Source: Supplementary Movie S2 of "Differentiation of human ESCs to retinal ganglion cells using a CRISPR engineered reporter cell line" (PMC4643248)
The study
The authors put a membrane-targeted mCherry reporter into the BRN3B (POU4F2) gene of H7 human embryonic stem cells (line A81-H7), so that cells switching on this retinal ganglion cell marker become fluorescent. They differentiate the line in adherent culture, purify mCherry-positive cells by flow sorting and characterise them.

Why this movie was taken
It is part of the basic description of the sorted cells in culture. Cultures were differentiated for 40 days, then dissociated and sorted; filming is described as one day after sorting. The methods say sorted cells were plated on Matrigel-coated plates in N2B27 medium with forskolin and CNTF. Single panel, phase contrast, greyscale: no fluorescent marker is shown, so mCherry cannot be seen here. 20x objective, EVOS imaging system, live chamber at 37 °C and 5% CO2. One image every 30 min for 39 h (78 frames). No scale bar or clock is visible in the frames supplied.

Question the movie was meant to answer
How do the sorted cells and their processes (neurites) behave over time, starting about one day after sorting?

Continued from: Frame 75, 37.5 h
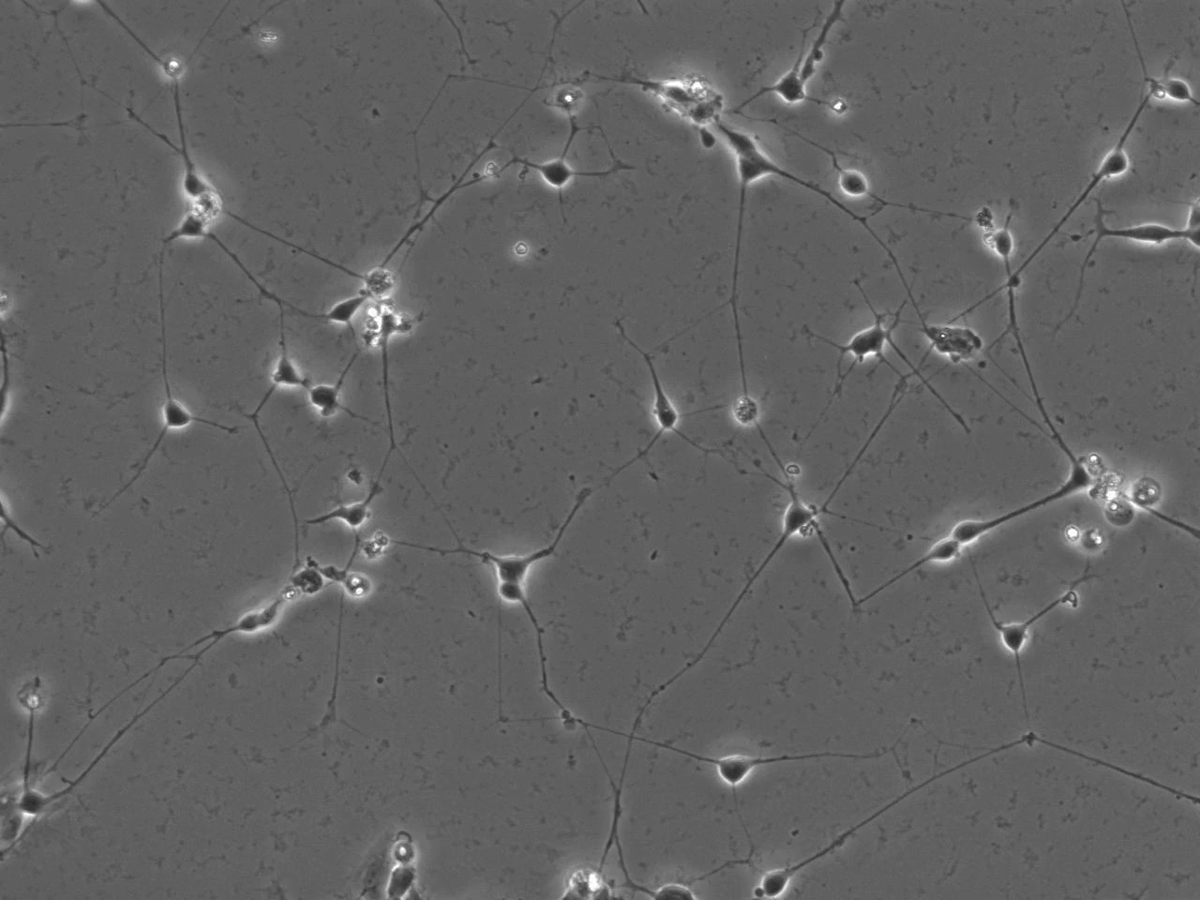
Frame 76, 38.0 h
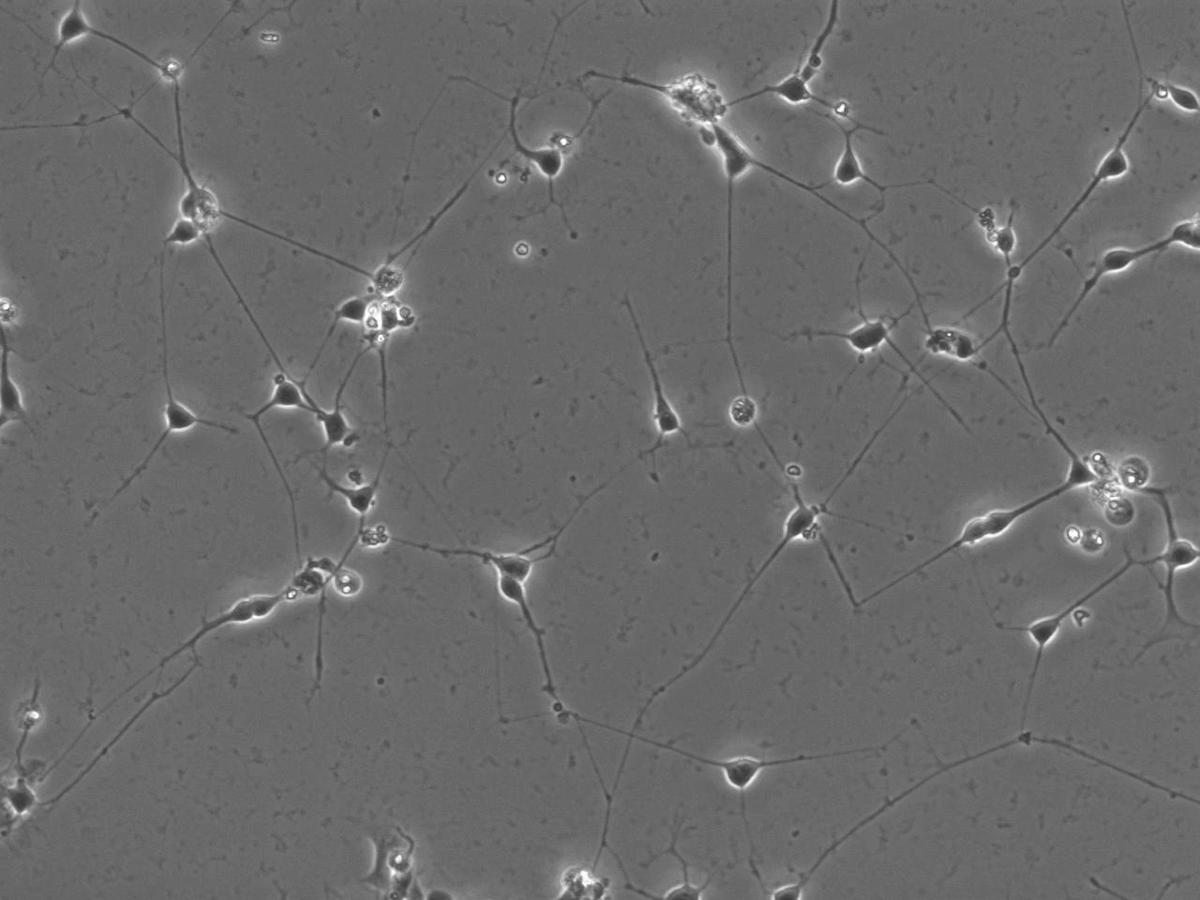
The neurons swap partners again, and the newest contact is already failing. The thick process from the forked pair's upper soma has lost its bulky tip and become slender, with a double root, and only a faint strand still spans to the central spindle neuron. That cell's lower-left process is reduced, while its long upper one remains. The pair's older cable to the node below holds, which would fit new contacts needing time or adhesion to become load-bearing, though one case cannot show it.

At right, a multipolar neuron moves into view, joined to the debris node by a bent process that probably replaces the earlier taut one. The lower-right neuron reaches one of its branches and straightens toward it, leaving the debris fragment beside the shaft, consistent with pulling on a living partner. Above them, a bipolar neuron loses its side branch and its soma slides forward along the remaining process, as in nucleokinesis.

The lower-chain somata draw together again, while their pinned bend persists. At left, two somata now sit in line on the lower node's cable.

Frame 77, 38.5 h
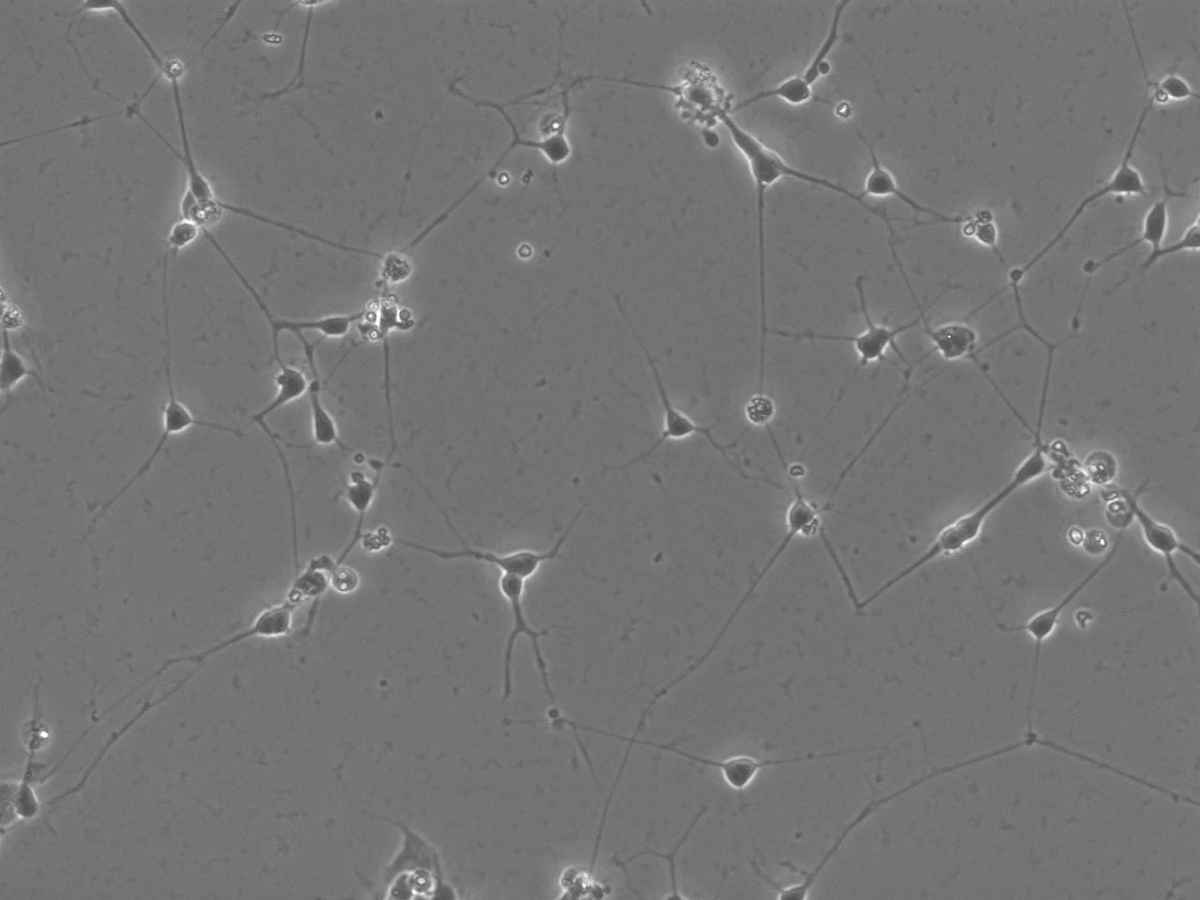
The neurons show side-to-side coupling: neurites touching mid-shaft deform each other. The bipolar neuron on the right has slid back toward its neighbour, while its beaded process now meets the right-hand chain and bends the formerly straighter cable outward. The granular cell's link holds the other side of that bend, so opposing tension is likelier than slack. Similarly, the multipolar neuron's sideways process forms a T-junction with the taut neurite, which has shifted toward it, while the central spindle neuron's thin link on the opposite side is no longer visible. The multipolar neuron's long free process is gone, consistent with resources favouring anchored branches.

The chain soma has moved with its debris, probably through adhesion. At left, a soma beside the debris swings onto the neighbouring cable and kinks it. The forked pair and the central spindle neuron have now parted: each keeps a free process pointing at the other across a clear gap. The pair's lower process splits, its new thick branch lying along an older fine strand, and the node below keeps its downward process, though it now ends short of the neighbouring cable. The cells remain connected but still rewiring, with no sign of settling into a fixed network.

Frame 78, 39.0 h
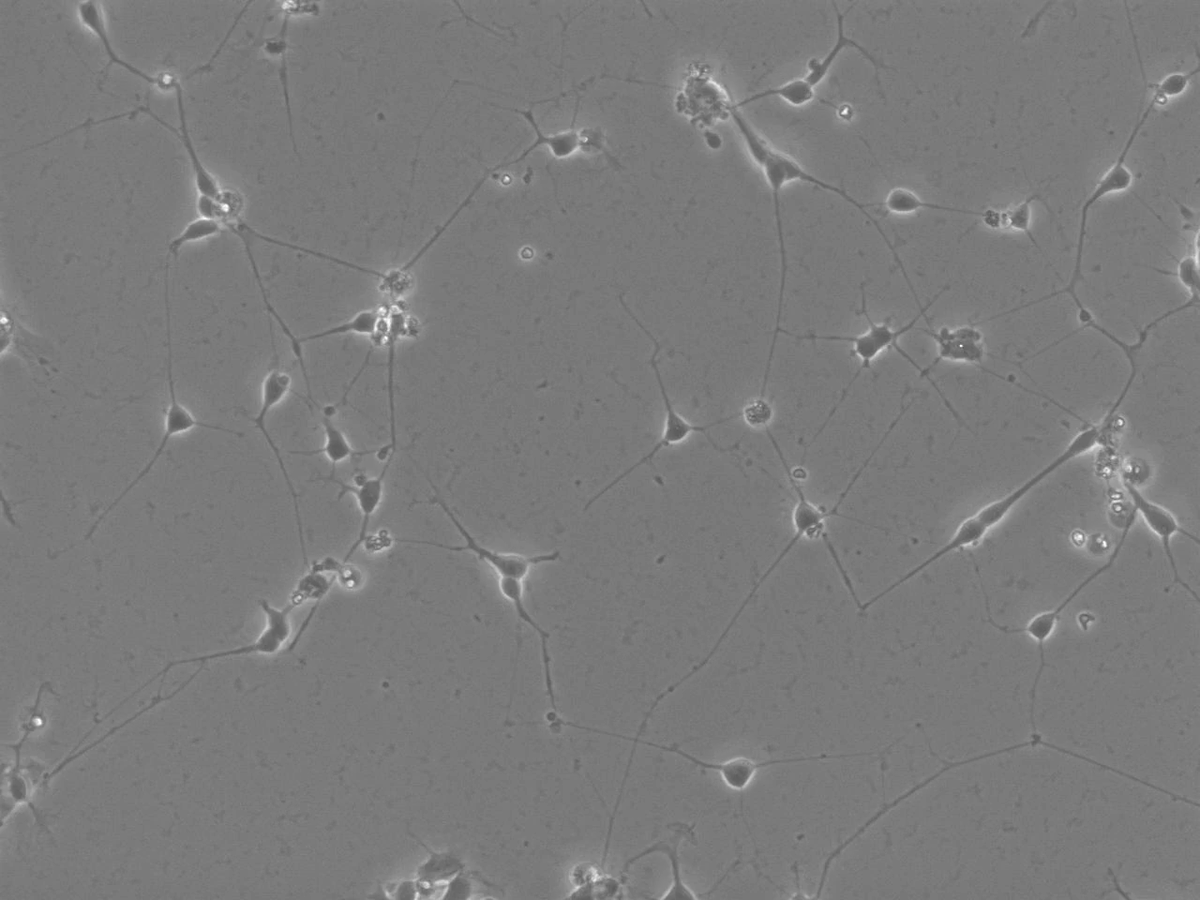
The right-hand neurons supply the best evidence yet that this network is held in tension. The bipolar neuron and its neighbour move away from the chain, and their process, now thicker, drags the junction with them by about three soma lengths. The granular cell's thin link still holds the chain just above, so the cable becomes a zigzag between opposing pulls, as suspected at 38.5 h. The load travels: the chain soma beside the debris is drawn about two soma lengths toward the displaced junction, and its connection to the lower pair lengthens but holds.

Elsewhere, processes are still being selected. The neuron beside the upper cable loses its upward process and becomes oval along one line. The forked pair's lower soma loses the thick branch seen at 38.5 h and keeps one strong link to the node, whose downward process has let go. The upper soma shortens its free process while the central spindle neuron lengthens the one facing it, so they do not meet. Image contrast has fallen since 37.5 h, so loss of the finest neurites is uncertain.

At 39 h, neurites persist throughout, but somata and contacts remain mobile; whether any contact is synaptic cannot be judged.

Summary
These sorted neurons build a network in which neurites are at once growing processes, tension-bearing cables and tracks for cell bodies. Regrowth is well advanced at 0 h, so the movie mainly shows remodelling. Growing tips probe neighbours and debris; some contacts hold and straighten, while others withdraw, such as the forked neuron's lower branch (by 6.1 h), or thin and part within an hour (37.5–38.5 h). Somata pause, then slide several soma lengths along neurites (by 4.1 h); even the round bipolar neuron, fixed until 8.6 h, moves about four soma lengths by 12.2 h. Processes often extend first and somata follow (28.4–28.9 h), probably through traction and actomyosin-driven nucleokinesis. Displacements spread through linked cells: the right-hand network jumps at 32.4 h, reverses by 34.9 h, and is pulled into a zigzag by 39.0 h. Death and debris formation continue beside this (0.5 and 15.7 h), and moving neurons carry or drop dead material (26.3–26.8 h). Neurites are still abundant at 39.0 h, but the network has not settled.

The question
The movie answers this clearly for general behaviour: many sorted cells survive, keep long neurites and migrate for 39 h, while continually extending, retracting and exchanging contacts. Comparing 0, 9.6, 25.8 and 39.0 h shows this. Some routes last, notably the taut neurite below the upper debris cluster and the long diagonal cable from its foot, although the neurites within them may change. Somal mobility varies; one left-hand neuron barely moves in 39 h.

It answers only partly for retinal ganglion cells specifically. Phase contrast shows neither BRN3B reporter nor axon identity, synapses or firing. Initial outgrowth precedes filming, half-hour sampling hides fast steps, contrast fades over the last 1.5 h, and without controls, effects of forskolin or CNTF cannot be judged.

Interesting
First, the neurites probably form a shared mechanical network. Sideways kinks (27.4–27.9 h), the recoil-like jump (32.4 h) and the zigzag (39.0 h) support tension strongly, and a thinned cable that recovers (19.2–20.8 h) suggests that links can yield without breaking; whether tension stabilises contacts is uncertain. Laser-cutting single neurites and measuring recoil would test this. Blebbistatin alone may not, since in mouse olfactory axons it steadied the network without visibly changing tension (PMC5478281).

Second, somata move in bursts, and sometimes reverse, along neurites. This resembles the bipolar somal translocation of newborn ganglion cells in developing retina (PMC5767219), so it could mean that the cells are immature. In the companion movie a week after sorting, the two clearest neurons still remodel neurites but shift only about one soma length in 24 h; that fits maturation, but the culture is also far sparser. I am confident of the movement, but not of its cause. Minute-scale imaging of mCherry, nuclei and centrosomes, with myosin or dynein inhibition, could distinguish nucleokinesis from passive pulling.

Third, debris-bearing nodes persist as junctions that neurons enter and leave. They may be sticky anchors, or contain living cells; dead material seems to be towed passively, with moderate confidence. Viability dyes, phosphatidylserine labelling and adhesive inert beads could separate passive anchoring, survival and active clearance.

